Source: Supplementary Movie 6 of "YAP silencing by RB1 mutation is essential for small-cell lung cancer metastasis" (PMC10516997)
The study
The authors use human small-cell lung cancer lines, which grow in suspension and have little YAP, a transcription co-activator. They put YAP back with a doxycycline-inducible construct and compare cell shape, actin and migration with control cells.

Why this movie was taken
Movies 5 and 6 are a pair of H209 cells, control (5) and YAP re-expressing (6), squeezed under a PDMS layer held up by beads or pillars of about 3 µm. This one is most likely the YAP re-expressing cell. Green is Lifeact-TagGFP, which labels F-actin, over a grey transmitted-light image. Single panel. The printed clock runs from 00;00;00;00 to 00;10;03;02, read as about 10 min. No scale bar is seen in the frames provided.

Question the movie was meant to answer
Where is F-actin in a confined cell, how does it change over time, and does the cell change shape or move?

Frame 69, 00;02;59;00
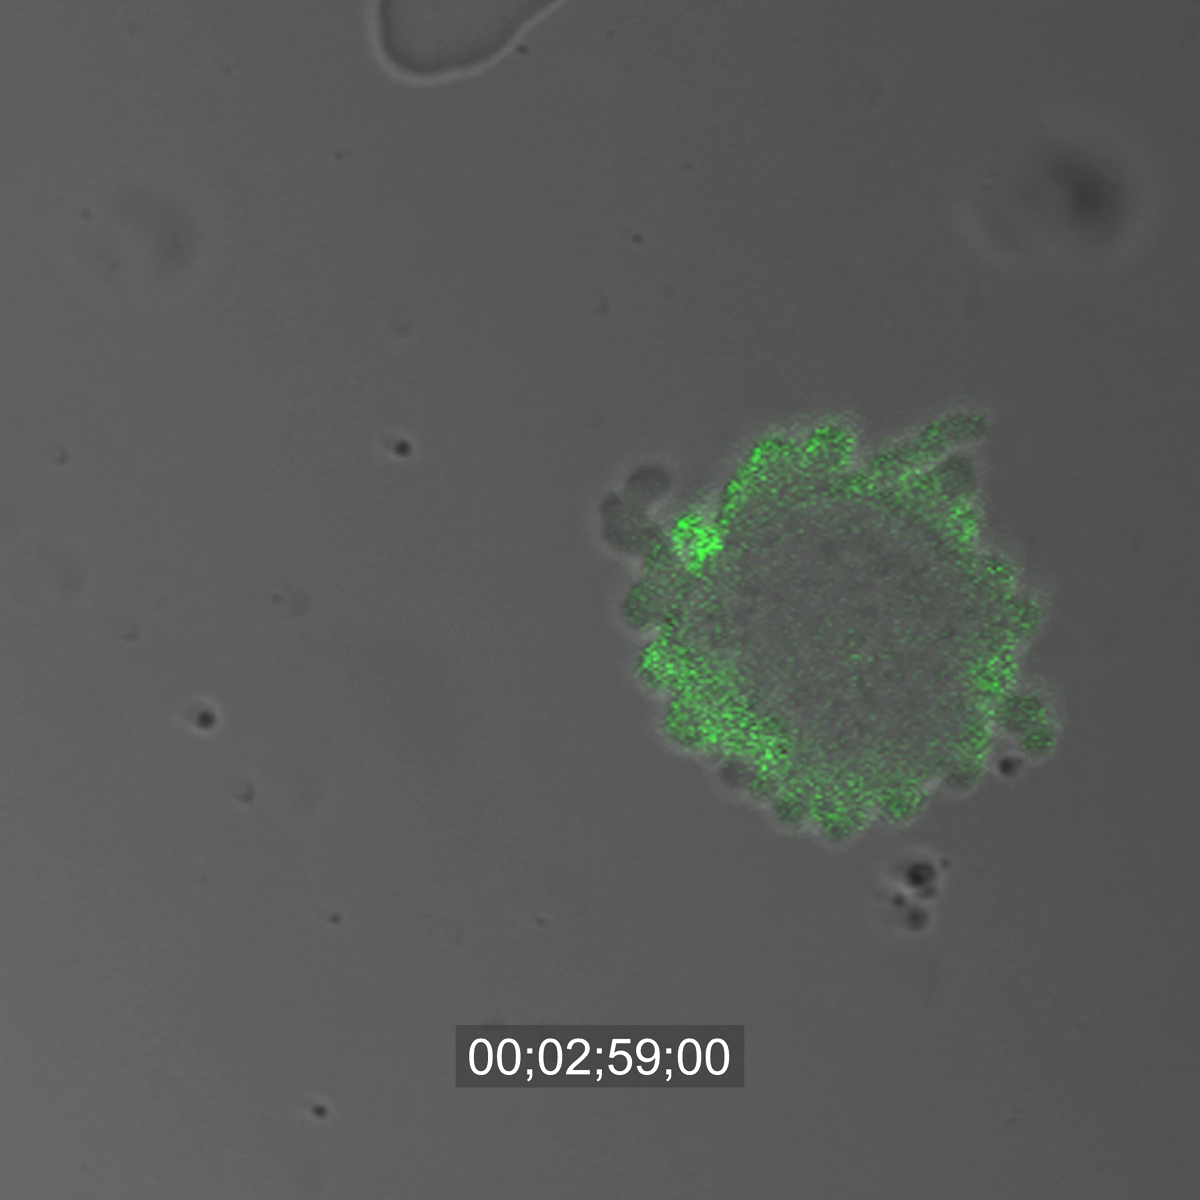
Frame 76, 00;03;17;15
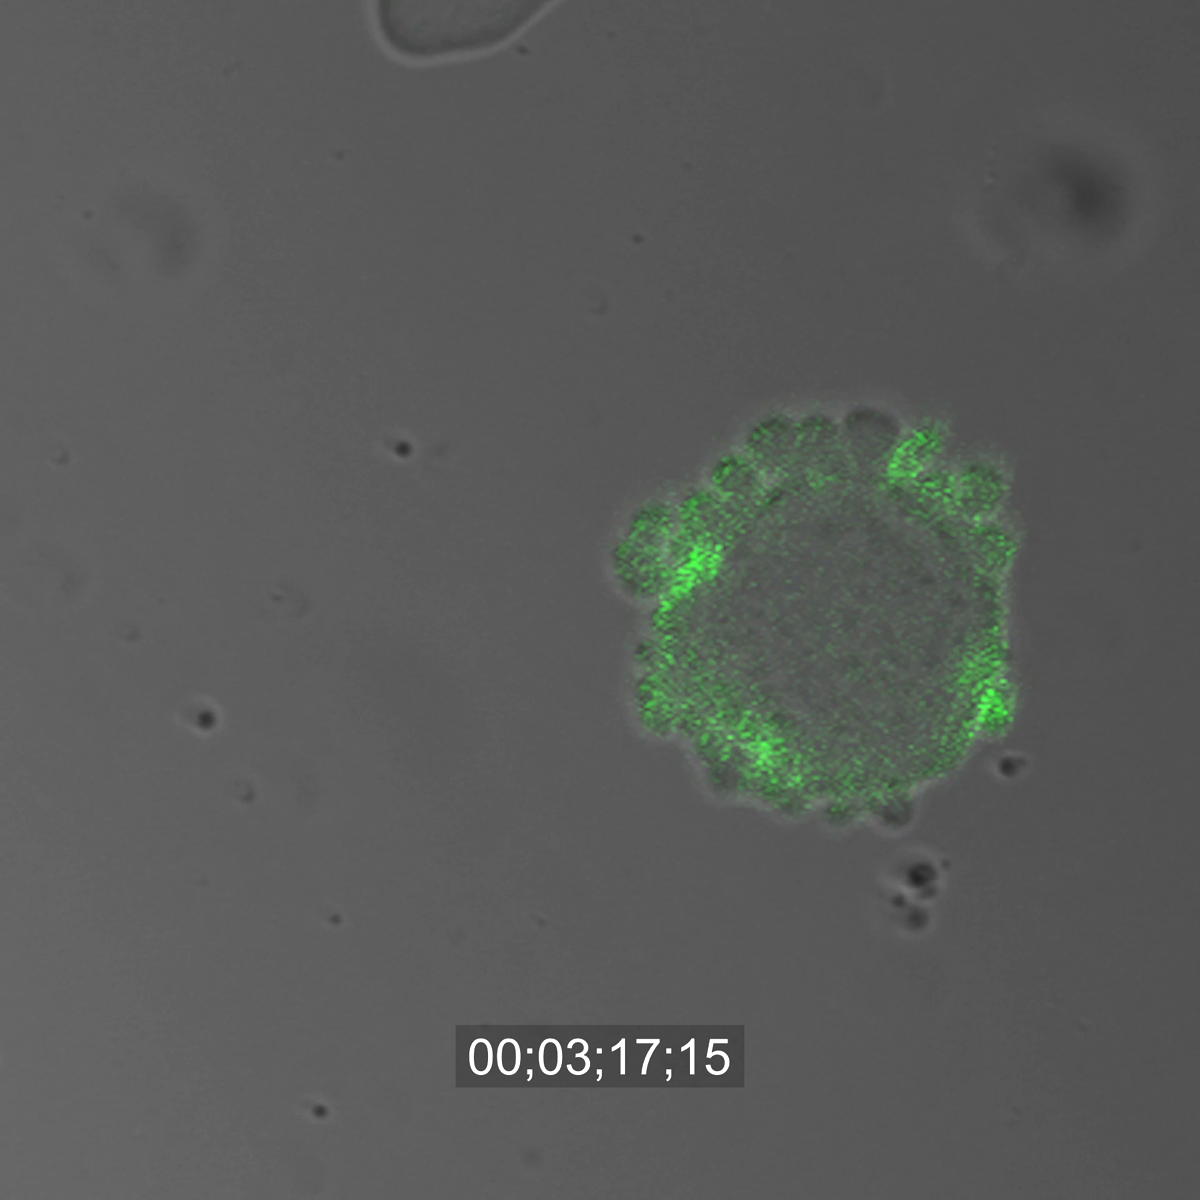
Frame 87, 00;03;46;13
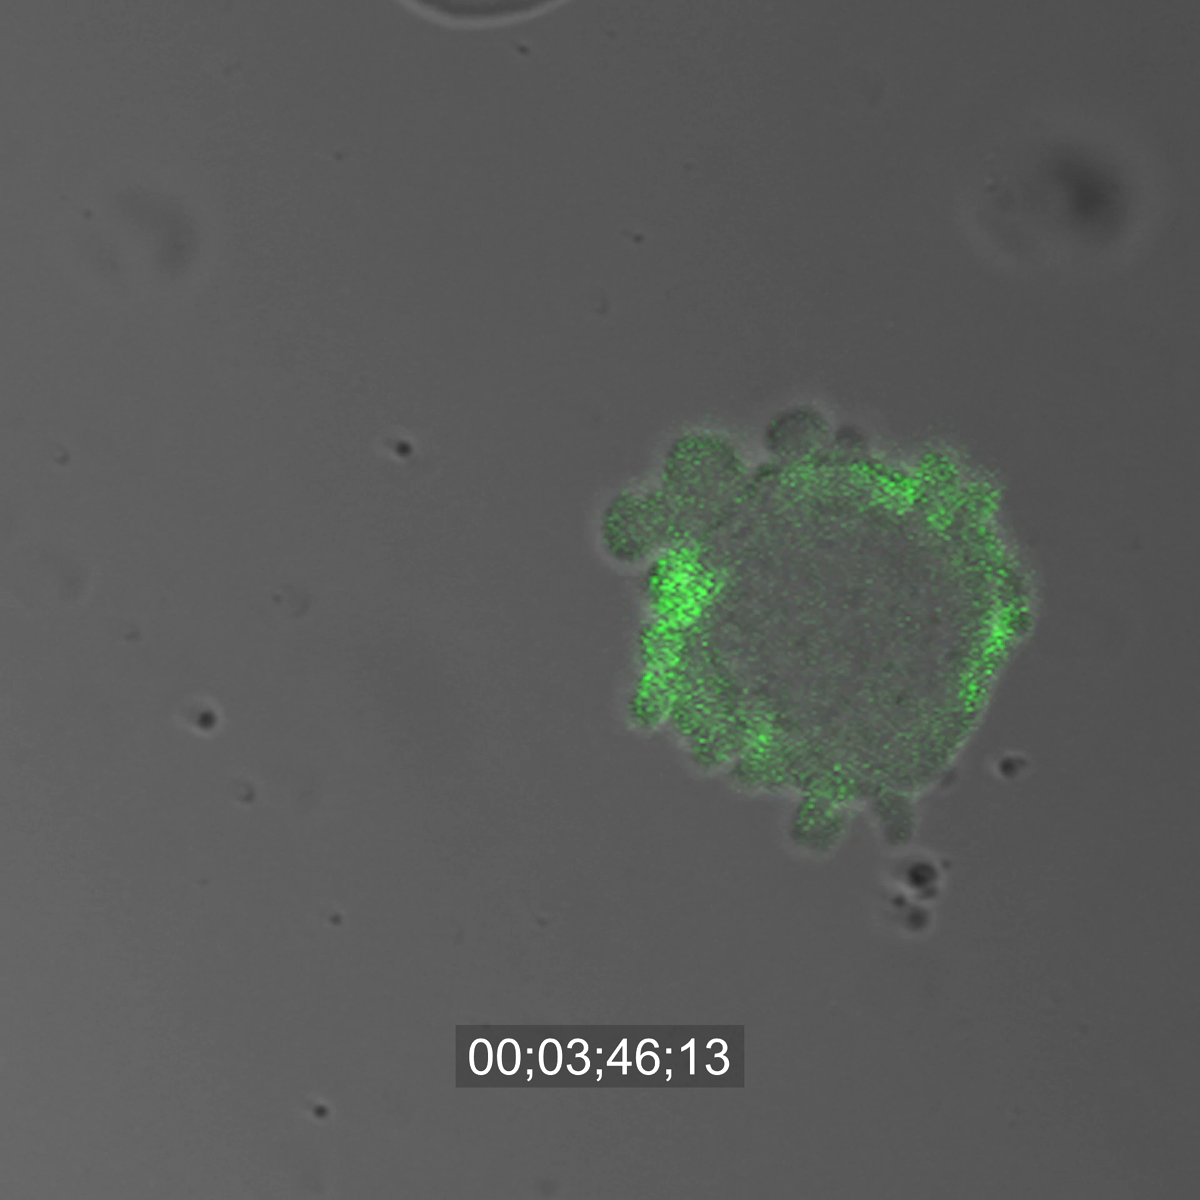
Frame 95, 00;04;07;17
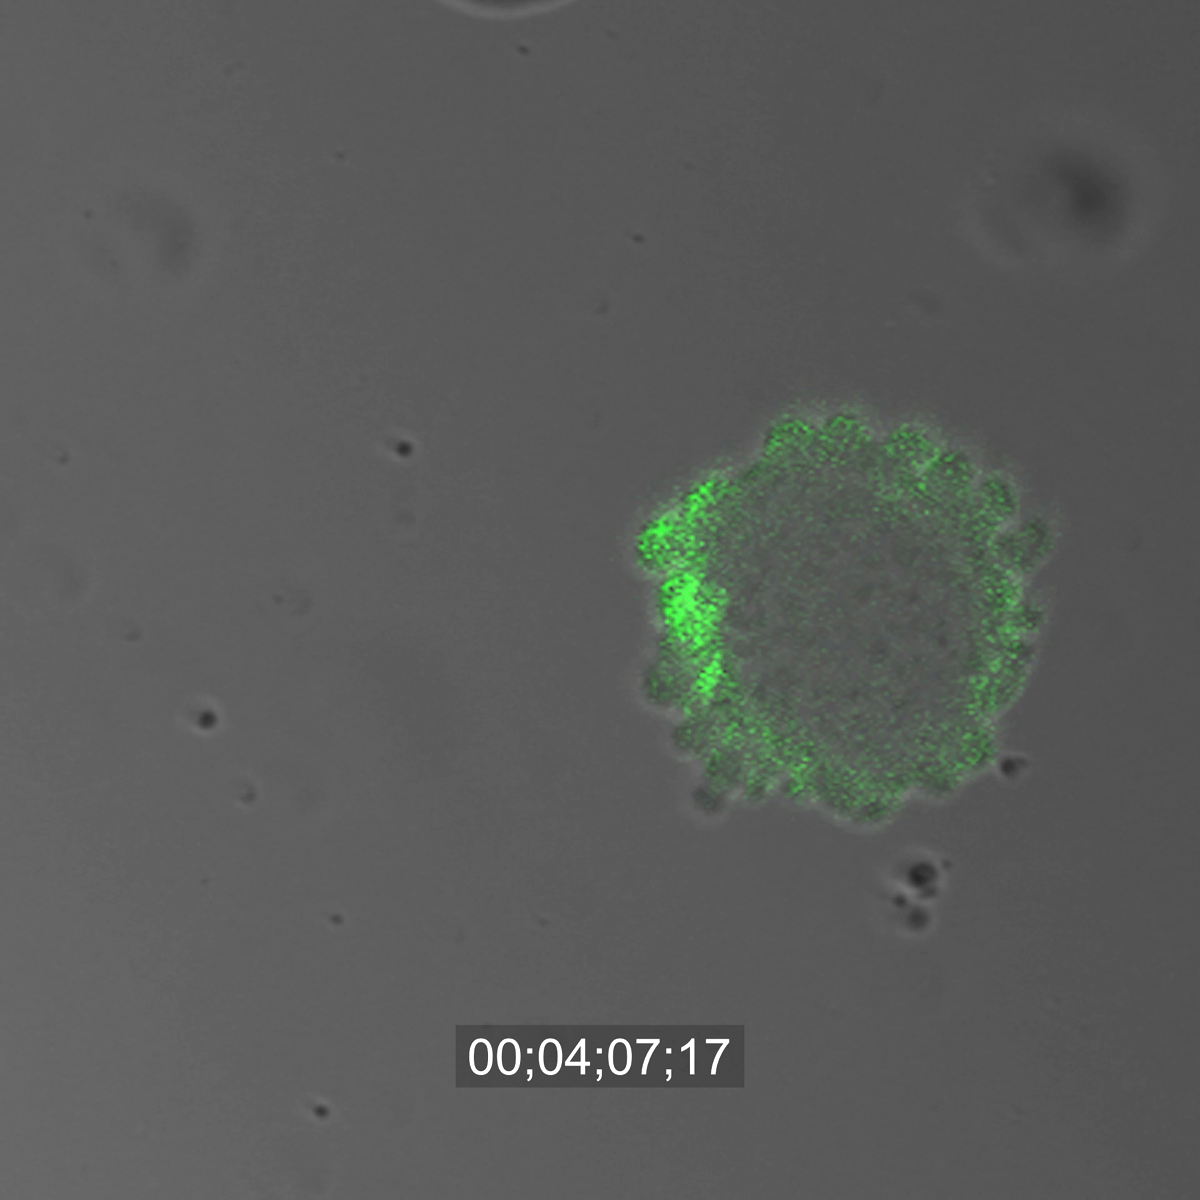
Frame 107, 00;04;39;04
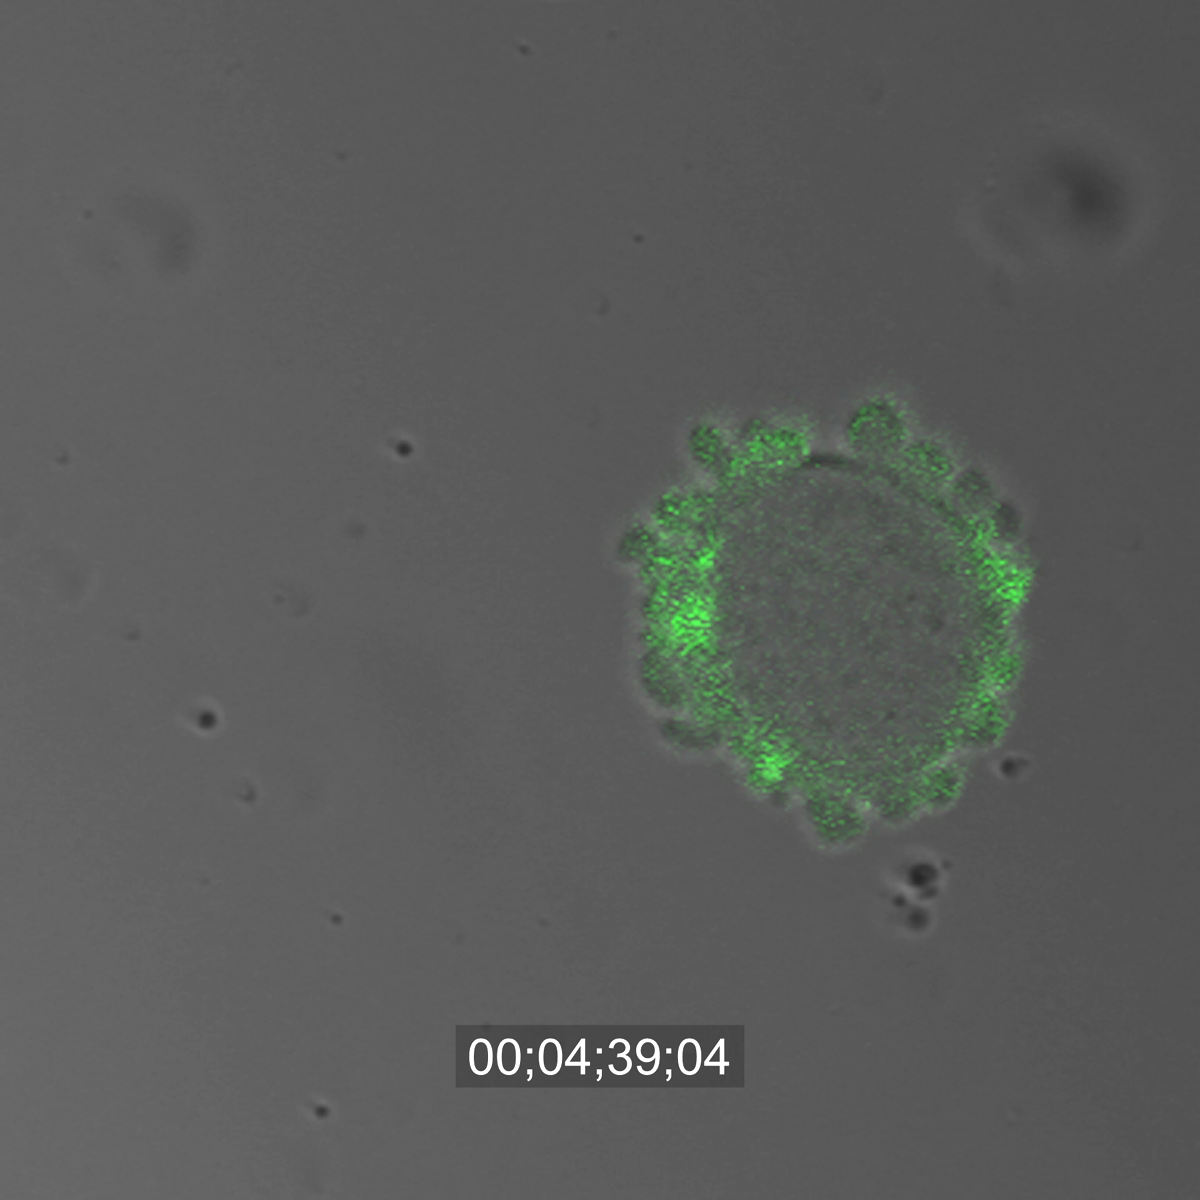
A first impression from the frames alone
The cell builds a one-sided F-actin site that looks like an abortive attempt to polarise. Seen: from about 2:59 a dense F-actin patch forms on the left, grows into a band by 4:07-4:18, weakens, and is diffuse by 5:55, while the cell body does not move that way or the opposite way. The notes put the peak F-actin offset at about a fifth of a cell radius, against about half in the companion migrating cell. Known: confined cells can break symmetry when a contractile rear cap reinforces itself. Inference: this cell may start that process but fail to cross the threshold, because blebs keep opening over the patch and stop retracting cortex from feeding it. YAP might then act on the maintenance of polarity rather than its initiation, which the background does not state.

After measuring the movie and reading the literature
A one-sided actin patch drifts, then fades
In one squeezed, blebbing lung cancer cell a bright actin patch stays on the left side for about three minutes, slides along the edge and vanishes, but nothing in the movie shows that this is a failed attempt to polarise.

The test this idea needs, many control and YAP cells with actin and myosin followed over time, cannot be run here: there is one YAP Lifeact cell and one control. What follows is one event in one cell.

Confined small-cell lung cancer cells move when one end becomes an actin-rich rear. In the control film the F-actin offset stays near half a cell radius. The cell here, most likely YAP re-expressing, blebs all round and keeps its size; its centre shifts about a quarter radius in ten minutes, with the direction depending on the method.

The left patch is real. It is the largest connected actin component in the film, from 165 to 352 s, with peak offset 0.21 of a radius at 255 s, falling to 0.02 at 371 s. But left bias was present from the first frame, with peaks of 0.17 before the patch, so 2:59 does not mark the onset of asymmetry. The patch also moves, about 50 degrees along the left flank, partly in jumps. Four of six lasting patches drift the same way. Rotation of the cell interior, perhaps 10-20 degrees in the window and poorly measured, may contribute but falls short.

Actin follows protrusion by about 10 s across the perimeter, as expected when cortex regrows in blebs. Yet a linear bleb-history model, checked on held-out epochs, predicts almost none of the one-sidedness (0.016 or less against 0.283). Something beyond simple local recoating is involved, and its nature is untested. I first thought the patch retreats from blebs; this weakens when the patch centroid is used and holds in only two of four drifting patches. The first reader's proposed cause, blebs opening over the patch, is likewise not supported.

Is it abortive polarisation? The first reader's refutation test comes close to being met: the film's patches placed at random angles reach a 95% limit of 0.28 against 0.283 observed. No front forms, the cell does not elongate, and actin direction is not coupled to later movement. Nor do shapes in the other films help: protrusion direction switches occur in control (3 of 11) as well as YAP tracks (3 of 18), debris included.

The source paper reports 'non-polar and dim' actin in YAP cells and plots intensity, amoeboid fraction and speed; I found no polarity over time. That sub-threshold fluctuations relax and supra-threshold ones amplify is known in zebrafish progenitors. What remains is a modest description: a transient drifting F-actin patch in one non-polar blebbing cell, cause open.

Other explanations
1. Chance grouping of independent patches / random turnover (about 25%). For: random angles for the same patches give median peak 0.24-0.25, 95% limit 0.28, observed 0.283 (p=0.035-0.09 by threshold); longest run p=0.02-0.17. Against: leftward mean before 370 s p=0.006-0.064, a window chosen after looking; the null already contains the large patch. 2. Rotation of the cell or cortex carrying a patch (about 12% as sole cause of the drift). For: 4 of 6 patches drift the same way; interior turns CCW by roughly 10-20 deg in 165-350 s. Against: that is less than the patch's 46-50 deg; interior turn is about 0 before 165 s though two patches drift then; rest of ring shifts 0 at 20 s (5 deg at 39 s, weak). Interior match is poor (0.14-0.21), though an imposed 8 deg turn was recovered. It would explain drift, not appearance or loss. 3. Abortive polarisation (about 10%). For: offset 0.21 vs about 0.5 in the control; brief rightward step under 0.1 R. Against: no front, elongation or lasting movement; similar asymmetry earlier; no reinforcement seen. Its proposed cause, blebs over the patch stopping growth, is not supported: bleb area at the patch centre is 1.31+/-0.19 by one track and 1.08 by the other, and the edge is smooth when brightest. 4. Optical artefact (about 3%). Against: local, mobile, ratio measure, bias largely disappears later.

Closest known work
Nearest: PMC4328143 (Cell 2015), opened at passages. Same: blebs in unpolarised cells act as random contractility fluctuations that relax below a threshold and amplify above it; flows then maintain polarity, reversibly. That is already the initiation/maintenance idea. Differs: zebrafish progenitors, myosin, LPA, no YAP, no drifting F-actin patch in the passages read. Left as new: only one description of a three-minute drifting F-actin patch in a YAP re-expressing lung cancer cell. PMC8982894 (PLoS Biol 2022), opened at passages: periodic cortical contraction waves round mouse blastomeres, 80-150 s; here no periodicity was shown. PMC7588466 (Nat Commun 2020), opened at passages: polar and apolar germ cells and actomyosin flow, in vivo. PMC4522647, PMC8253594, PMC11068741, PMC4598863: abstracts in search only. PMC10516997: source.

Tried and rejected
Bleb retreat as a general rule: withdrawn (2 of 4 drifting patches). YAP-specific abandoned protrusions: withdrawn (3 of 11 vs 3 of 18 tracks). Linear bleb recoating as the cause of the band: rejected, fitted and held out. Lasting body movement away from the patch: not found. Bleaching, illumination or clipping as the cause: judged unlikely. Rotation: not settled. First segmentation returned nothing; two Movie 4 seeds failed. Not runnable here: many-cell frequency of initiation vs duration, myosin imaging, contractility change. Searches: checks.

